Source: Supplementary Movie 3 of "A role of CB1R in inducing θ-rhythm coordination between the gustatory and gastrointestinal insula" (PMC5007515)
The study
The authors image voltage-sensitive dye signals in living slices of rat insular cortex (Wistar, postnatal days 14-22, for this drug). They test how anandamide (AEA), a cannabinoid receptor agonist, affects activity in the gustatory insula (Gu-I) and the neighbouring gastrointestinal (GI-Au-I) and cardiovascular (CV-Au-I) autonomic insula.

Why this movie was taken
10 µM CGP55845, a GABA-B receptor blocker, was added to the bath containing 3 µM AEA; Supplementary Movie 2 is the AEA-only control. The movie opens with a labelled transmitted-light view, then shows RH414 signals as pseudocolour (ΔF/F0 × 10⁻², −0.10 to +0.17) over the slice. Green to red is above baseline (excitatory), blue is below, and values near zero are uncoloured. Rostral is left. The thick dashed line is the pia; MCA is the middle cerebral artery; AI is agranular insula. The triangle sits on the drawn GI-Au-I/CV-Au-I border, although the movie legend calls it the Gu-I/GI-Au-I boundary. Camera interval 8 ms; printed clock reaches 1600 ms. Scale bar 1 mm.

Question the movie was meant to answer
With GABA-B receptors blocked in the presence of AEA, where and when do signals above or below baseline appear across the insular regions, and how do they change over time?

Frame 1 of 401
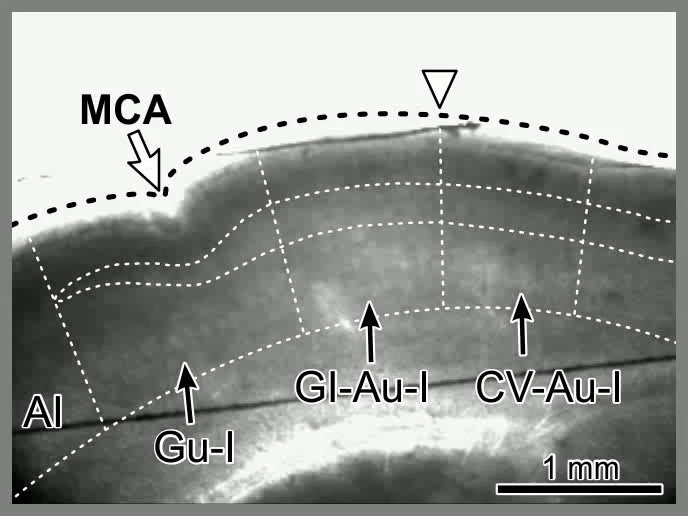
This slice holds a strip of insular cortex in which neighbouring areas serve taste (Gu-I), gut (GI-Au-I) and cardiovascular function (CV-Au-I), running rostral to caudal beneath the pia. Each area is a layered network of pyramidal cells, which excite one another within and across areas, and GABAergic interneurons, which limit how far and how long that excitation spreads. The two inner dashed lines probably bound granular layer IV. They converge at the edge of AI, as expected where layer IV disappears, while the bright tissue deep to the cortex is probably myelinated white matter.

From other work, AEA acts on CB1 receptors, which reduce transmitter release from many GABAergic and some glutamatergic terminals, and it can also activate TRPV1 channels. GABA-B receptors normally provide slow restraint, opening postsynaptic potassium channels and suppressing release presynaptically. CGP55845 removes this restraint while AEA is present, so the experiment asks whether network excitation changes in timing, extent or recovery. RH414 will report the summed membrane potential of many neuronal processes rather than the spikes of single cells.

For now the cortex is shown only in transmitted light: its layers and the surface notch at the MCA are visible, but its electrical state is not yet displayed.

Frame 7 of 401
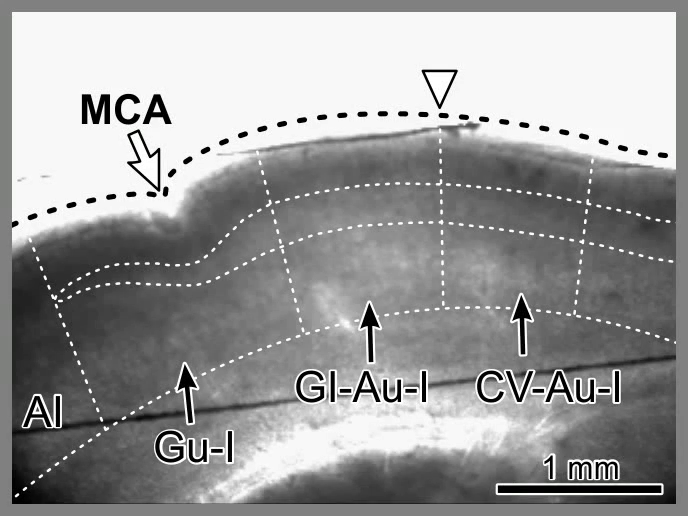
The insular cortex shows no biological change over this interval. Gu-I, GI-Au-I and CV-Au-I keep the same layers and borders, and the slight sharpening of tissue texture comes from video compression rather than from cells moving or swelling. This is still the labelled anatomical view, with no running clock or RH414 overlay, so its stillness says nothing about whether the neurons are quiet or active. Transmitted light shows where cell-rich grey matter and probable myelinated fibres lie, but not membrane potential. Whether pyramidal networks are already depolarizing under AEA with GABA-B receptors blocked therefore remains open until the dye signals appear.

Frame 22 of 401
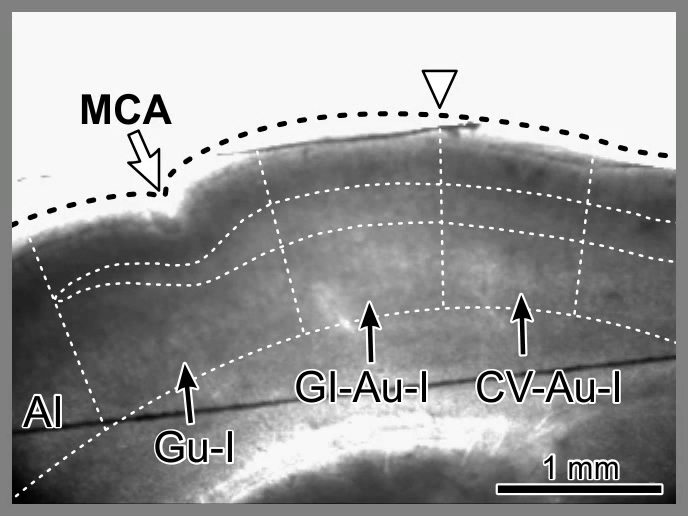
The insular cortex still shows no change: Gu-I, GI-Au-I and CV-Au-I keep the same layers, borders and tissue texture, including around CV-Au-I. This is the same held transmitted-light view, without a running clock or RH414 signal, so no recording time has passed and the stillness cannot be read as electrical silence.

What the anatomy does offer is a prediction to test. No dashed border marks a physical gap in the tissue; the cortical sheet runs unbroken from Gu-I through both autonomic areas, so horizontal axons of pyramidal cells could carry excitation across all three. If GABA-B receptors had been limiting that spread under AEA, blocking them should probably let depolarization reach farther or last longer. That can only be judged once the dye signals appear, and against the AEA-only control.

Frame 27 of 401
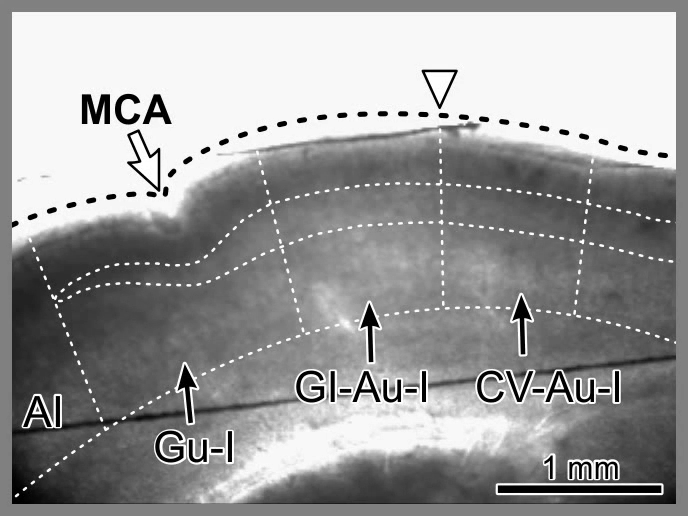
The insular cortex again shows no change: the layers and borders of Gu-I, GI-Au-I and CV-Au-I stay the same, and the slightly smoother texture in Gu-I is a compression effect. This is still the held anatomical view with no running clock or RH414 signal, so it gives no evidence about whether the neurons are active.

When the dye signals appear, they will report membrane potential relative to a baseline (ΔF/F0), not its absolute level. If AEA and CGP55845 have already shifted the resting potential of these neurons, for example by removing a tonic GABA-B potassium current, that steady shift would probably be absorbed into F0. The recording can therefore show transient population depolarizations and their recovery, but uncoloured cortex will not prove that its cells rest at a normal potential.

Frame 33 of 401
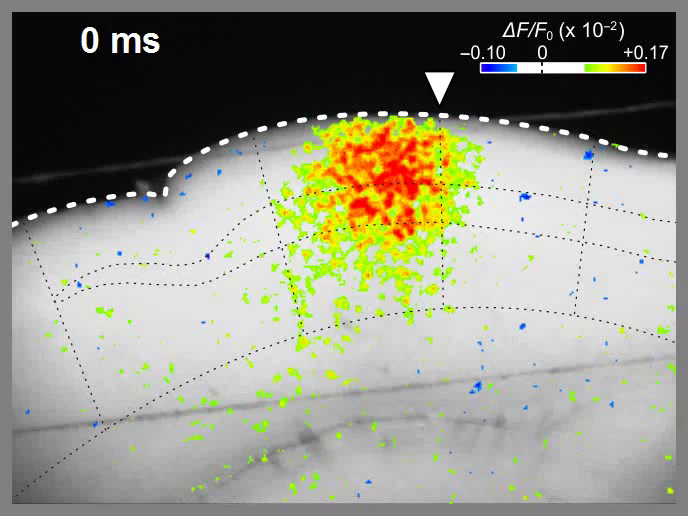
A large population of neurons in GI-Au-I is already depolarized when the recording opens at 0 ms. The RH414 signal is strongest in layers I–III and the probable layer IV, and weakens through the deep layers toward the white matter. It spills only about 0.25 mm past the border into CV-Au-I, while most of Gu-I stays near baseline. Pyramidal cells are probably exciting one another here, with the strong superficial signal coming largely from their dendrites and from layer II/III cells. That depth profile does not prove where the activity began.

Because the movie cuts from the anatomical still to ongoing activity, the onset is not shown, and no stimulus is marked, so this could be a spontaneous burst or an evoked response. The scattered spots elsewhere, above and below baseline, look like noise rather than organized excitation or inhibition. GABA-B block may have favoured this burst, but only the AEA-only control can tell.

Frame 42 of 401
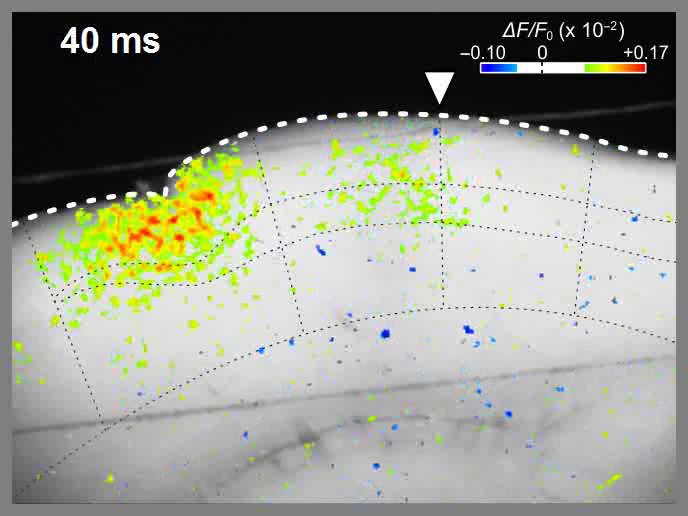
Excitation is now strongest in Gu-I, while the GI-Au-I population repolarizes. The GI-Au-I signal falls steadily from 0 ms, fading earliest in the deep layers and leaving a weak remnant in layers I–III and probable layer IV by 40 ms. Gu-I depolarization is clear by 24 ms and strengthens quickly, mostly in layers I–III near the MCA, with little deep signal.

The tissue between the two active zones stays mostly near baseline, so no continuous suprathreshold wave is seen crossing the border. Long-range axons from GI-Au-I probably recruit Gu-I cells, which then amplify the input through recurrent excitation, but a common input or a separate burst could also explain this sequence.

GI-Au-I decays even with GABA-B receptors blocked, so these receptors are not needed for this early recovery. GABA-A inhibition, potassium currents and synaptic depression are likelier causes. CV-Au-I is not recruited beyond its rostral edge.

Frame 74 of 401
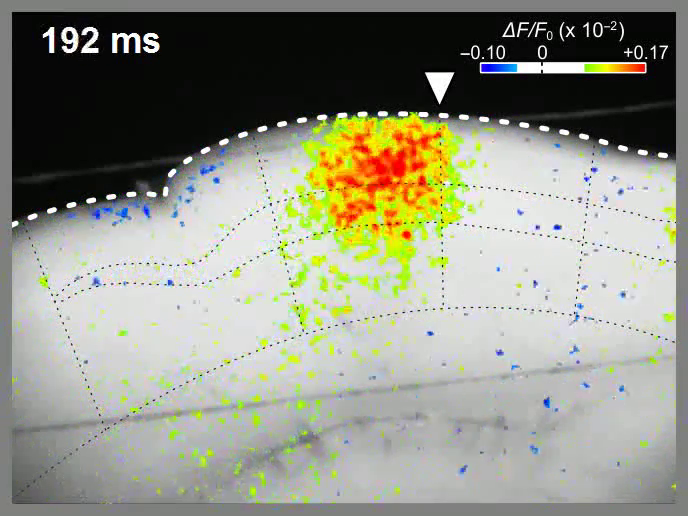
Excitation has travelled back from Gu-I into GI-Au-I, completing a GI-Au-I to Gu-I to GI-Au-I sequence. Gu-I depolarization intensified until about 120 ms, spreading from layers I–III through layer IV into the deep layers, as expected if superficial pyramidal cells recruit deeper ones. Weaker signal beyond the cortex may partly be scattered light.

While Gu-I peaks (about 64–112 ms), sparse below-baseline signal lies under the pia across GI-Au-I and clears as excitation arrives. It could be after-hyperpolarization from GI-Au-I's own burst or inhibition driven by Gu-I. With GABA-B blocked, GABA-A inhibition or intrinsic potassium currents are likelier, although baseline reference effects are possible. Gu-I shows a similar patch near the pia by 192 ms.

Unlike the first transfer, this return crosses the border continuously. The front enters superficial GI-Au-I near 112 ms and covers its roughly 1 mm in about 45 ms, some 20–25 mm/s. In other work, cortical axon collaterals conduct near 1 m/s (PMC5326753), so neurons are probably recruited one after another, perhaps through layer II/III connections. By 168 ms a strong focus sits in GI-Au-I while Gu-I collapses, and by 192 ms it is weakening. CV-Au-I stays largely unrecruited apart from a faint, transient mid-to-deep signal around 96–120 ms. GI-Au-I's renewed response shows that its earlier recovery did not leave it refractory for long.

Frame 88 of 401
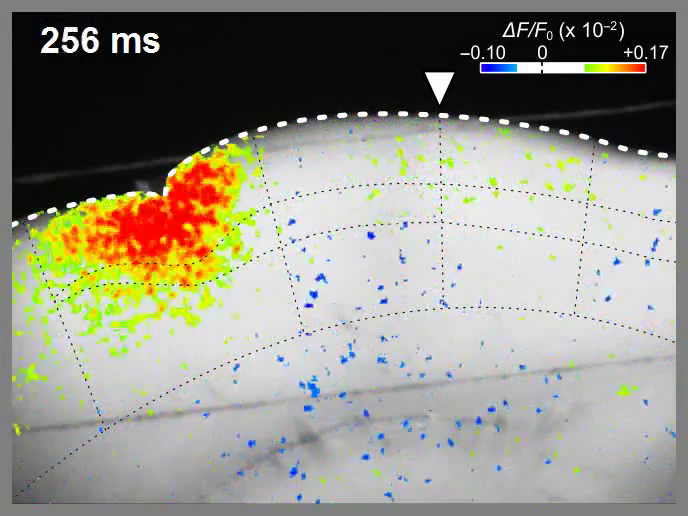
Gu-I fires a second burst as GI-Au-I repolarizes, so the two populations are now alternating. Gu-I depolarization restarts about 200 ms after its first onset near 24 ms, a rate of roughly 5 Hz, although two bursts cannot establish a stable rhythm.

GI-Au-I again fades earliest in its deep layers and rostral part, leaving a shrinking superficial remnant at the CV-Au-I border. In Gu-I, the below-baseline signal near the pia is gone by 216 ms, and faint depolarization appears in layers I–III around the MCA at 224 ms. It intensifies sharply between 232 and 256 ms and enters the deep layers, as expected if recurrent excitation amplifies a small input.

The cortex between the two areas stays near baseline, as in the first transfer. GI-Au-I axons may trigger Gu-I as it recovers, but intrinsic rebound or shared pacing is also possible. GABA-B signalling is not required for this alternation. CV-Au-I shows only sparse superficial signal, and below-baseline spots reaching into white matter are not clear evidence of inhibition.

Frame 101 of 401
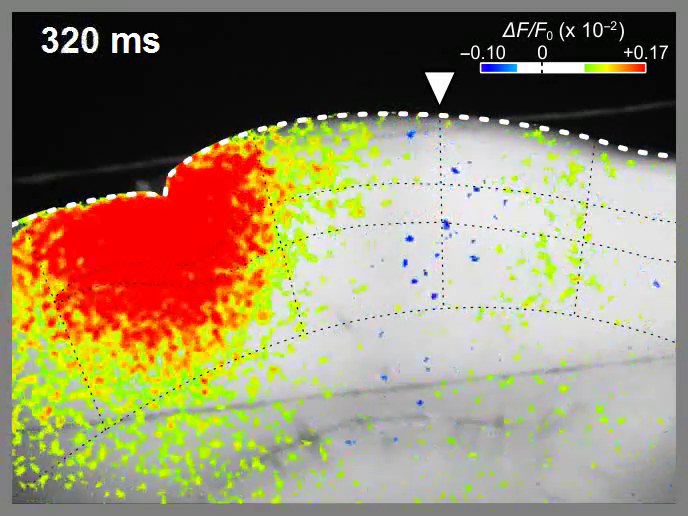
Gu-I's second burst reaches full strength and begins to re-enter GI-Au-I, repeating the earlier return. Gu-I depolarization expands strongly between 256 and 296 ms, saturating the display through layers I–III and IV and entering the deep layers and AI. Recurrent excitation probably drives this growth, while weaker signal beneath the cortex may again be partly scattered light.

GI-Au-I again shows sparse below-baseline signal under the pia just before it is entered, at about 272–296 ms. Its return at the same phase makes pure noise less likely, though whether it is inhibition, after-hyperpolarization or a baseline effect stays open.

The GI-Au-I border holds until about 304 ms; by 320 ms depolarization spreads through rostral GI-Au-I, farthest in layers I–III. This crossing follows Gu-I's onset by roughly 80–90 ms, as in the first cycle. That is too long for axonal conduction alone, so GI-Au-I probably needs accumulated input or recovery from its last burst before its cells join.

Caudal CV-Au-I develops a weak signal, superficial at 272 ms and through most layers by 296 ms. It appears ahead of the front, with most intervening cortex near baseline, so long-range or shared input is likelier than contiguous spread.

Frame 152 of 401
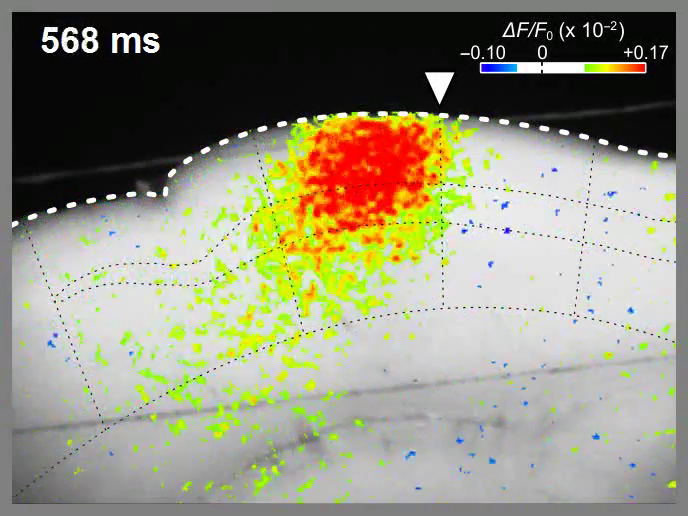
Gu-I and GI-Au-I complete another exchange, so three Gu-I bursts now support a network oscillation near 5 Hz that persists with GABA-B receptors blocked. GI-Au-I peaks near 360 ms as Gu-I fades, then shrinks by 400 ms to a superficial remnant at the CV-Au-I border. Gu-I restarts in layers I–III near 424 ms, 200 ms after its last onset, saturates the display by 488 ms and begins to enter superficial GI-Au-I near 504 ms. At 568 ms GI-Au-I again holds the main focus.

The areas recover differently: GI-Au-I keeps its superficial signal longest, whereas Gu-I clears near the pia first and leaves weak deep signal toward GI-Au-I. The deep lag is only about 8 ms, so deep pyramidal cells may repolarize slightly later, though scattered light may contribute.

CV-Au-I again shows weak mid-layer depolarization during the Gu-I burst, at 488 ms. This recurrence favours phase-locked input over noise, probably too weak to ignite local recurrent excitation. Sparse below-baseline signal under the GI-Au-I pia recurs just before the return (472–496 ms). The below-baseline spots at 400 ms extend into white matter, so they remain poor evidence of inhibition.

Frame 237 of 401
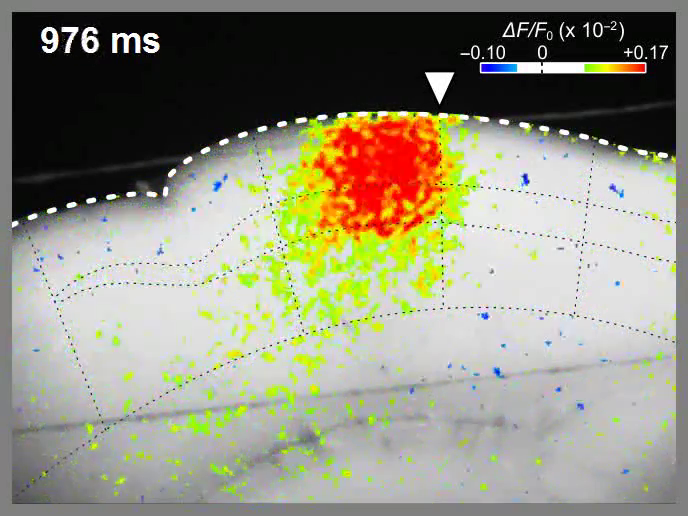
The Gu-I–GI-Au-I network now runs as a steady oscillator. Gu-I restarts near 624 ms and again near 824 ms, so its onsets keep the 200 ms spacing (5 Hz), and GI-Au-I dominates at 776 and 976 ms much as it did at 568 ms.

Each Gu-I burst still grows from faint depolarization around the MCA to display saturation in about 56 ms. It enters superficial GI-Au-I near 700 and 900 ms, and GI-Au-I leads by about 750 and 950 ms. Gu-I's onset overlaps GI-Au-I's superficial remnant, with near-baseline cortex between them, again favouring long-range coupling or a shared drive.

Gu-I dips below baseline after its third burst (584–616 ms), near the pia first and then through its layers, before restarting. This fits an after-hyperpolarization, although sparser spots beyond the cortex keep it uncertain.

Burst extent shows no obvious trend, although saturation hides peak amplitude. Potassium currents, synaptic recovery and GABA-A inhibition could together reset each cycle without GABA-B signalling. In other work, TRPV1 activation induced theta-band coordination between gustatory and autonomic insula in rat slices (PMC4717328), so AEA may act through TRPV1.

CV-Au-I again depolarizes weakly during both Gu-I bursts (near 700 and 880–904 ms), strengthening the case for phase-locked, subthreshold input.

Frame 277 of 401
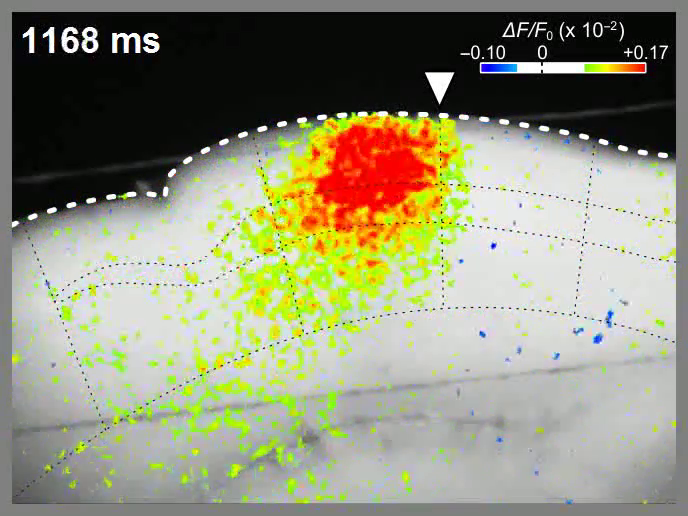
The Gu-I–GI-Au-I network completes one more cycle and returns almost to its starting state: at 1168 ms GI-Au-I holds a focus much like that at 976 ms, with slightly more residual signal in deep layers toward Gu-I. Gu-I has barely any signal at 1008 ms but is strongly depolarized in layers I–III by 1040 ms, about 1 s after its first burst, which keeps the rhythm near 5 Hz.

Gu-I then saturates the display through layer IV into the deep layers by 1104 ms, when its excitation is already entering superficial GI-Au-I. Just before this, at 1056–1088 ms, sparse below-baseline signal again lies under the GI-Au-I pia, the same phase as in earlier cycles.

Gu-I's superficial signal collapses between about 1136 and 1168 ms. So abrupt a recovery suggests active termination, probably by GABA-A inhibition or potassium currents, rather than slow passive decay.

CV-Au-I again depolarizes weakly, mainly in its deep layers, while Gu-I is active (1072–1104 ms), yet stays quiet apart from its rostral edge when neighbouring GI-Au-I bursts. Its input therefore follows Gu-I's phase, favouring long-range or shared drive over spread from GI-Au-I.

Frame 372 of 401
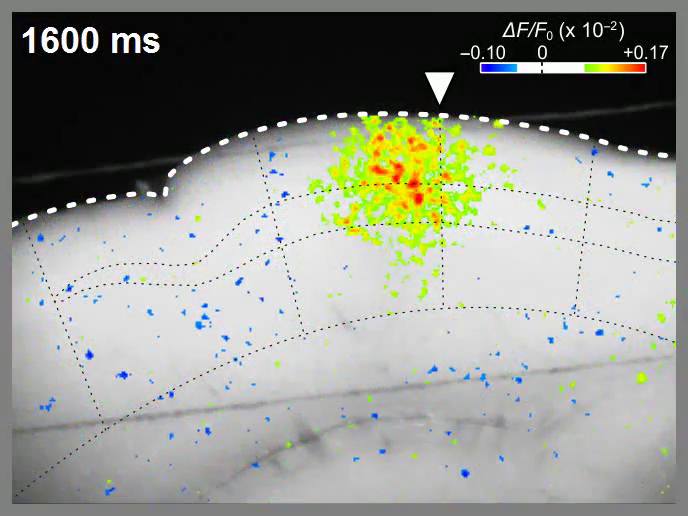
The recording ends with the Gu-I–GI-Au-I network still oscillating: at 1600 ms, GI-Au-I is partway through repolarization, leaving a remnant mainly in layers I–IV across the CV-Au-I border, much as at 400 ms. The clock then stops, so this is not the rhythm dying out.

Two more cycles have run. Gu-I restarts near 1216 and 1416 ms, so its eight bursts since 24 ms are spaced by about 200 ms, with no missed beat. Each saturates layers I–III within about 56 ms and begins crossing into superficial GI-Au-I roughly 80 ms after its onset (near 1296 and 1496 ms). Sparse below-baseline signal precedes these crossings under the GI-Au-I pia, near 1280 and 1464 ms.

Gu-I has lost most of its superficial signal by 1552 ms. At 1576 ms below-baseline spots cluster beside the MCA near the pia, where the burst was strong, as they did around 1384 ms. This favours a brief after-hyperpolarization, probably from GABA-A inhibition or potassium currents, since GABA-B receptors are blocked. By 1600 ms only scattered spots remain, probably noise.

Caudal CV-Au-I again depolarizes weakly during both Gu-I bursts (near 1280 and 1472–1520 ms), ahead of the front, consistent with phase-locked subthreshold input.

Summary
Gu-I and GI-Au-I behave as two coupled excitatory populations that take turns depolarizing. GI-Au-I is already active at 0 ms. As it repolarizes, Gu-I ignites in layers I–III around the MCA (24 ms), reaches its deep layers by about 120 ms, and excites superficial GI-Au-I from about 112 ms. The front crosses GI-Au-I at about 20–27 mm/s. Gu-I collapses while GI-Au-I holds the focus (168–192 ms) and shrinks toward the CV-Au-I border. Gu-I restarts near 224, 424, 624, 824, 1016, 1216 and 1416 ms: eight bursts, all visible, about 200 ms apart (5 Hz). The rhythm is still running at 1600 ms, with GI-Au-I repolarizing and Gu-I near baseline.

Recurrent excitation between pyramidal cells probably builds each burst. GABA-A inhibition, potassium currents or synaptic depression probably end it, because cycling continues with GABA-B receptors blocked. CV-Au-I receives only weak excitation beyond its rostral edge. AEA may promote the rhythm through TRPV1, whose activation induces theta-band coordination here in other work (PMC4717328), but this movie does not test that.

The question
The movie answers where and when signals appear. Above-baseline signals alternate between Gu-I and GI-Au-I at about 5 Hz, strongest in layers I–IV, with no obvious trend in extent. CV-Au-I depolarizes weakly during Gu-I bursts (near 100, 296, 488, 700, 890, 1090, 1280 and 1490 ms). Below-baseline signal is sparse. Its most credible clusters lie near the pia: in GI-Au-I before most returns (near 88, 280, 488, 1072, 1280 and 1464 ms), and in Gu-I after its bursts (clearest near 192, 592, 1384 and 1576 ms).

Comparison with the AEA-only movies of this slice shows what may change with GABA-B block. The rhythm and CV-Au-I's weak signal are present without the blocker. Half of superficial GI-Au-I is above baseline about 84 ms after Gu-I reaches the same level here, against about 102 ms in Movie 2 and 94 ms in the uncorrected Movie 1, so propagation is modestly earlier. In Movie 2 about two thirds of superficial GI-Au-I goes below baseline before each return, against at most a tenth here. That contrast depends on Movie 2's baseline, which was reset using the CGP-sensitive component; Movie 1 shows little below-baseline signal. Display saturation hides peak amplitude, the onset is not shown, and many slices are needed.

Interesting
Transfer is asymmetric. Excitation appears in Gu-I across near-baseline cortex, but returns to GI-Au-I as a continuous front, about 80 ms after Gu-I's onset. Its speed is far below axonal conduction, so it is probably a relay of neurons, perhaps in layer II/III; the other direction may use long-range or shared drive. I am fairly sure of the pattern, unsure of the wiring. Cutting superficial or deep layers at the border, or silencing one area optogenetically, would test it.

CV-Au-I's weak depolarization follows Gu-I, skipping the neighbouring GI-Au-I phase. It also occurs with AEA alone, so GABA-B block does not create it. It may be subthreshold long-range input. Confidence is moderate; cycle-averaged RH414 signals with patch recordings, and silencing Gu-I, would test it.

GI-Au-I's sparse dip under the pia comes while Gu-I bursts and clears as the front arrives. It could be residual GABA-A inhibition driven by Gu-I, or after-hyperpolarization from its own burst. Confidence is low because baseline choice matters so much. Patch recordings, a pre-drug baseline and a GABA-A blocker would test it. Deep Gu-I signal is less intriguing: it outlasts the superficial signal by only about 8 ms and is gone by about 590 ms, before the next restart, so it is unlikely to carry activity between cycles.

